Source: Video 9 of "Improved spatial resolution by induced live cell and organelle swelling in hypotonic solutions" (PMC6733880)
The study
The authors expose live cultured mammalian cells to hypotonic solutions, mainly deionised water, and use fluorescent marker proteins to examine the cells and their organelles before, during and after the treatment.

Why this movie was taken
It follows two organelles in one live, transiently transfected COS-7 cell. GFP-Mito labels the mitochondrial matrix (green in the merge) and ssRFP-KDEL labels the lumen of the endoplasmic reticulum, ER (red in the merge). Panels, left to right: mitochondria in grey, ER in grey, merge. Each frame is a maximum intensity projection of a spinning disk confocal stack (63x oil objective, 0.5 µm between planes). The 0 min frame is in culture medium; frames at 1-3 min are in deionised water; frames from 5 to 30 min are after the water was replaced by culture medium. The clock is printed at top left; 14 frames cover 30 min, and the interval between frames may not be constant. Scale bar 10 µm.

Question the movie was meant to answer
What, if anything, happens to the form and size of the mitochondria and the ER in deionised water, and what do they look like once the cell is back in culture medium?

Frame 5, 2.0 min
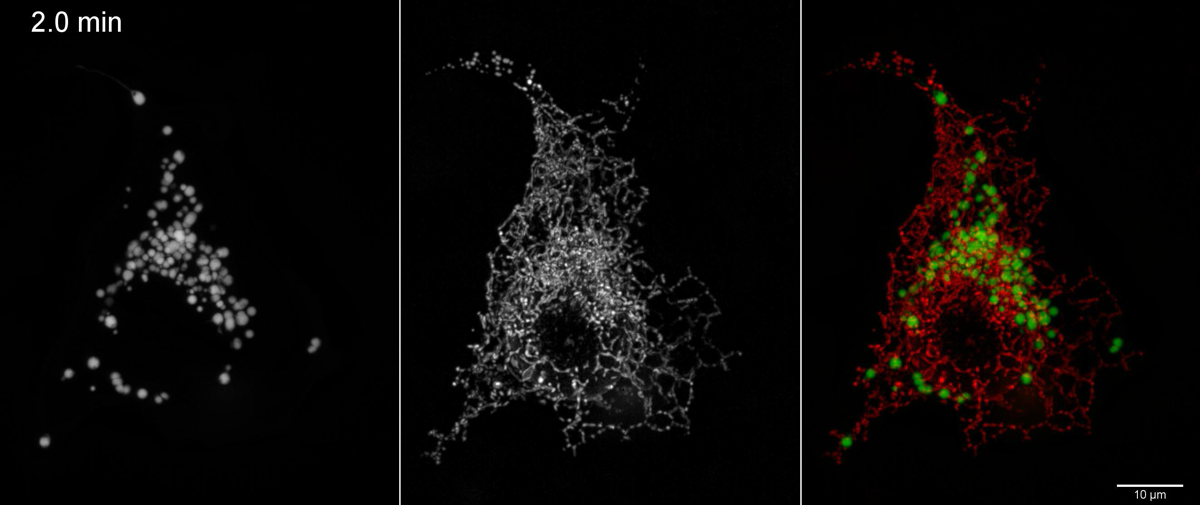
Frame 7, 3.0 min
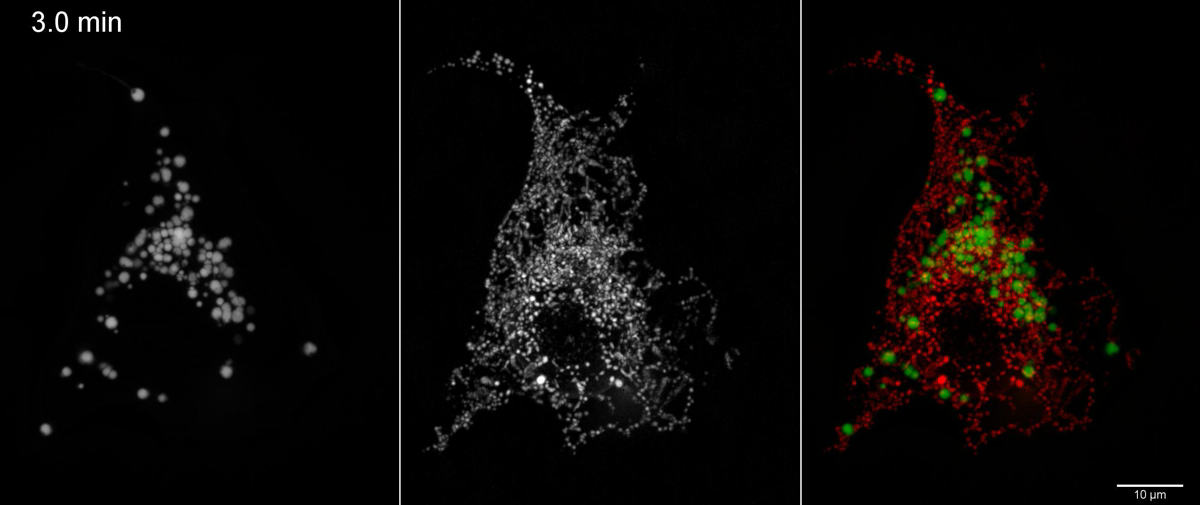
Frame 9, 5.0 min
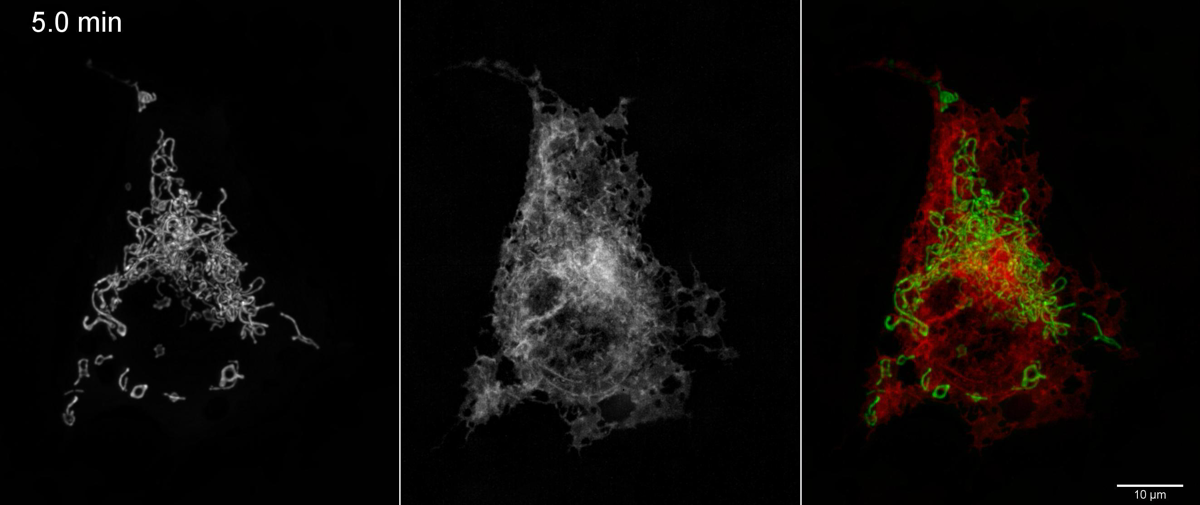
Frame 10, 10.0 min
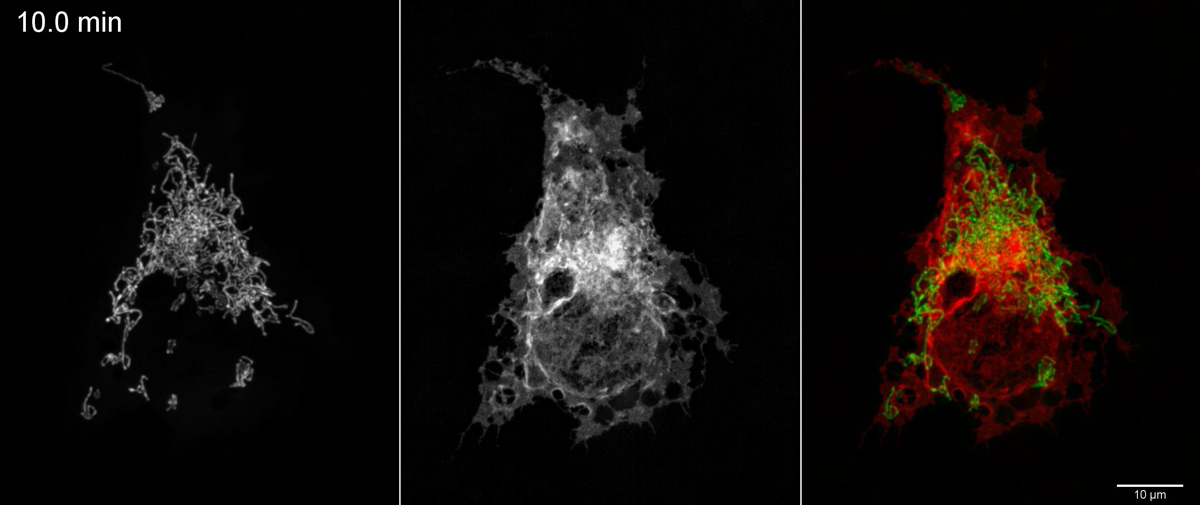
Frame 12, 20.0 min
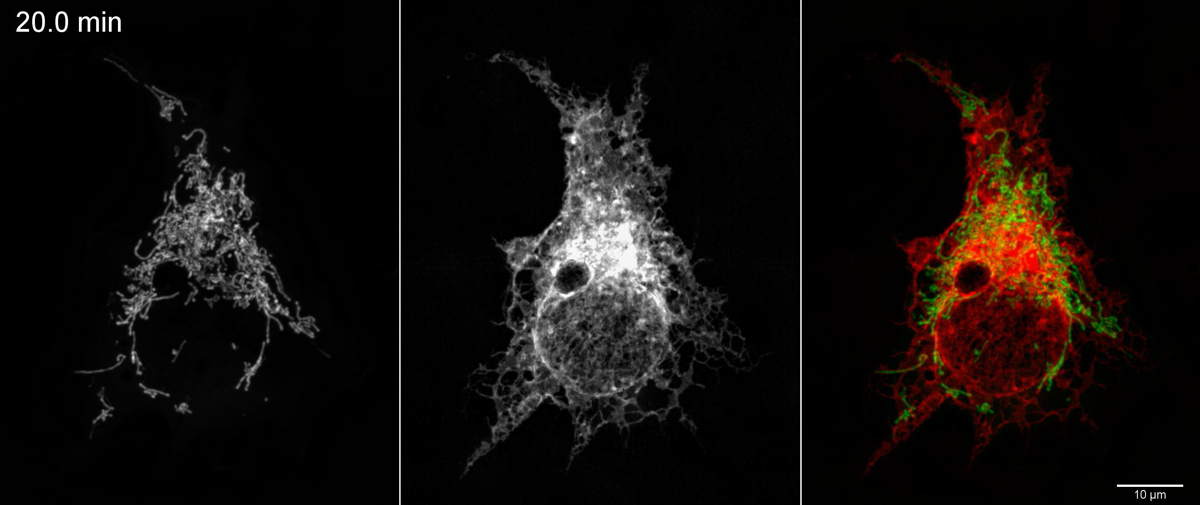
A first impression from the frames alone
Single swollen mitochondria return in place as rings, curls or tangles, then open. Seen: spheres at 3.5 min give way by 5 min to thin loops, curls or a branched thread at nearly the same sites, and many loops have opened by 10 min. Established: a sphere that loses volume has excess membrane, and stressed mitochondria can form donuts. Inference: one sphere stores the membrane of a whole tubule, and extension is so fast that the ends cannot be pulled apart, so the tubule folds on itself. A bright ring could instead be a flattened disc or cup with a thick rim, or a closed torus made by self-fusion. These are three different routes from sphere to tubule, and the movie skips the 1.5 min in which they would differ.

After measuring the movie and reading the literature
Swollen mitochondria return in place, sometimes looped
In one cell put back into medium after water, about ten isolated round mitochondria became thin threads near where they were, some looped or tangled, but loops were just as common before swelling, and a faster movie of another cell shows round mitochondria stretching into rods and then threads without a ring stage.

What caused the loops is untested: no movie labels part of a matrix, blocks fusion or resolves the ring floor. Two counts also go against the first reading. Before water, the margin of this cell already held 5 clear loops, and at 5 min it holds 5. And the objects over the nucleus have no visible parent spheres.

What is seen is narrower. In one COS-7 cell, ten isolated spheres at 3.5 min match objects at 5 min with a mean shift of 1.9 µm, against 3.8 µm for random positions. Two large rings have holes with 3-5% of rim signal, while 0 of 4 spheres tested has a hole. Both rings lose the clear hole by 10 min, one becoming a three-armed thread and the other a tangle.

The missing 1.5 min is filled by a different cell. In Video 11, at 5 s steps, four isolated U-2 OS spheres become ellipsoids, rods and then tubules in about 30 s; 0 of 4 shows a ring or cup. RPE-1 mitochondria in Video 10 also pass through rods. Extension is fast, yet ends part freely, so speed alone does not fold a tubule. COS-7 in Video 10 does show curls and tangles; why is unknown.

Contour length is kept within 16% in 2 of 3 mitochondria here; the third reads 1.11-1.55, and two in Video 11 range from 0.79 to 1.30. A sphere storing about one tubule's membrane is a reasonable inference, not a measurement.

One loop in Video 10 has a hole before swelling, none reliable at 105-210 s and a hole again from 240 s, in matrix and outer membrane. Loops may therefore survive swelling, but this is one object near the resolution limit. A cup with a 20 nm floor, as seen by electron microscopy after uncoupling (PMC5762872), and self-fusion both remain open.

The source paper already reports that single mitochondria stay unfragmented and recover their size, and its Fig. 6 shows the 5 min rings without comment. Figs 3, 7 and S1a add no description of recovered shape. What is left is a modest shape description and one possible case of a loop that closes and reopens. Imaging pre-marked rings each second with photoactivated matrix would decide.

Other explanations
1. Flattened disc or cup with thick rim: about 0.25 for the two large rings. For: PMC5762872 shows most uncoupler-induced fluorescent rings are indented spheroids, with matrix as thin as 20 nm that could look empty here; corner spikes on the rings would suit a deflated vesicle. Against: hole signal 3-5% of crest, similar to the best control ring; no cup stage in 4 of 4 in Video 11. Not excluded.
2. Self-fusion into a new torus after return: about 0.15. For: neighbouring Video 11 threads meet and seem to join by 190-200 s. Against: contact cannot be told from fusion; loops were as frequent at 0 min. Untested.
3. Several spheres fusing into a ring: about 0.15 for the right-hand ring, which had a satellite sphere at 3-3.5 min; its length lineage was too complex to check.
4. Other mitochondria moved in: about 0.1. Site matching beats chance, but single pairs across 1.5 min are uncertain.
5. Projection: crossing threads can mimic loops; likely for tangles, less so for isolated rings.

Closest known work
Nearest: PMC6733880, the source (opened): single mitochondria round up unfragmented and revert in size. PMC5762872 (opened): CCCP makes tubules shorten to spheroids without fission; fluorescent rings mostly lack a through hole. Same: single tubule-to-sphere change and ring ambiguity. Differs: uncoupler, forward direction only in the passages read. PMC12211560 (passages opened): model and STED analysis of fission-independent sphere-tubule change; names donuts and lassos as known shapes; no osmotic recovery found. PMC11069511 (passages opened): hypotonic giant organelle vesicles including mitochondria; no return to tubules found. PMC13627768 (abstract only): pearling with continuous contour. Liu and Hajnoczky 2011 on altered fusion dynamics: not opened, seen only as cited in PMC5762872. Left as new: looped and branched shapes on return, rough length keeping in a few mitochondria, and one loop that closes and reopens.

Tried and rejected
Ring enrichment after swelling: rejected, 5 loops before and 5 after in the same margin. Hole counting by Euler number missed the small ring at (109,360) in frame 1, so a flooding test was used that finds known rings. That test gives unreliable or negative ratios when the crest is near noise in Video 10; those were not counted as holes. Strict length conservation: not upheld (1.11-1.55 at the ring site, up to 1.30 in Video 11). Whole-cell skeletons were not compared because the central network is unresolved. Video 11 segmentation breaks and joins the central objects, so only isolated mitochondria are used for length. The ER channel was not used, since a projection cannot show ER passing through a hole.

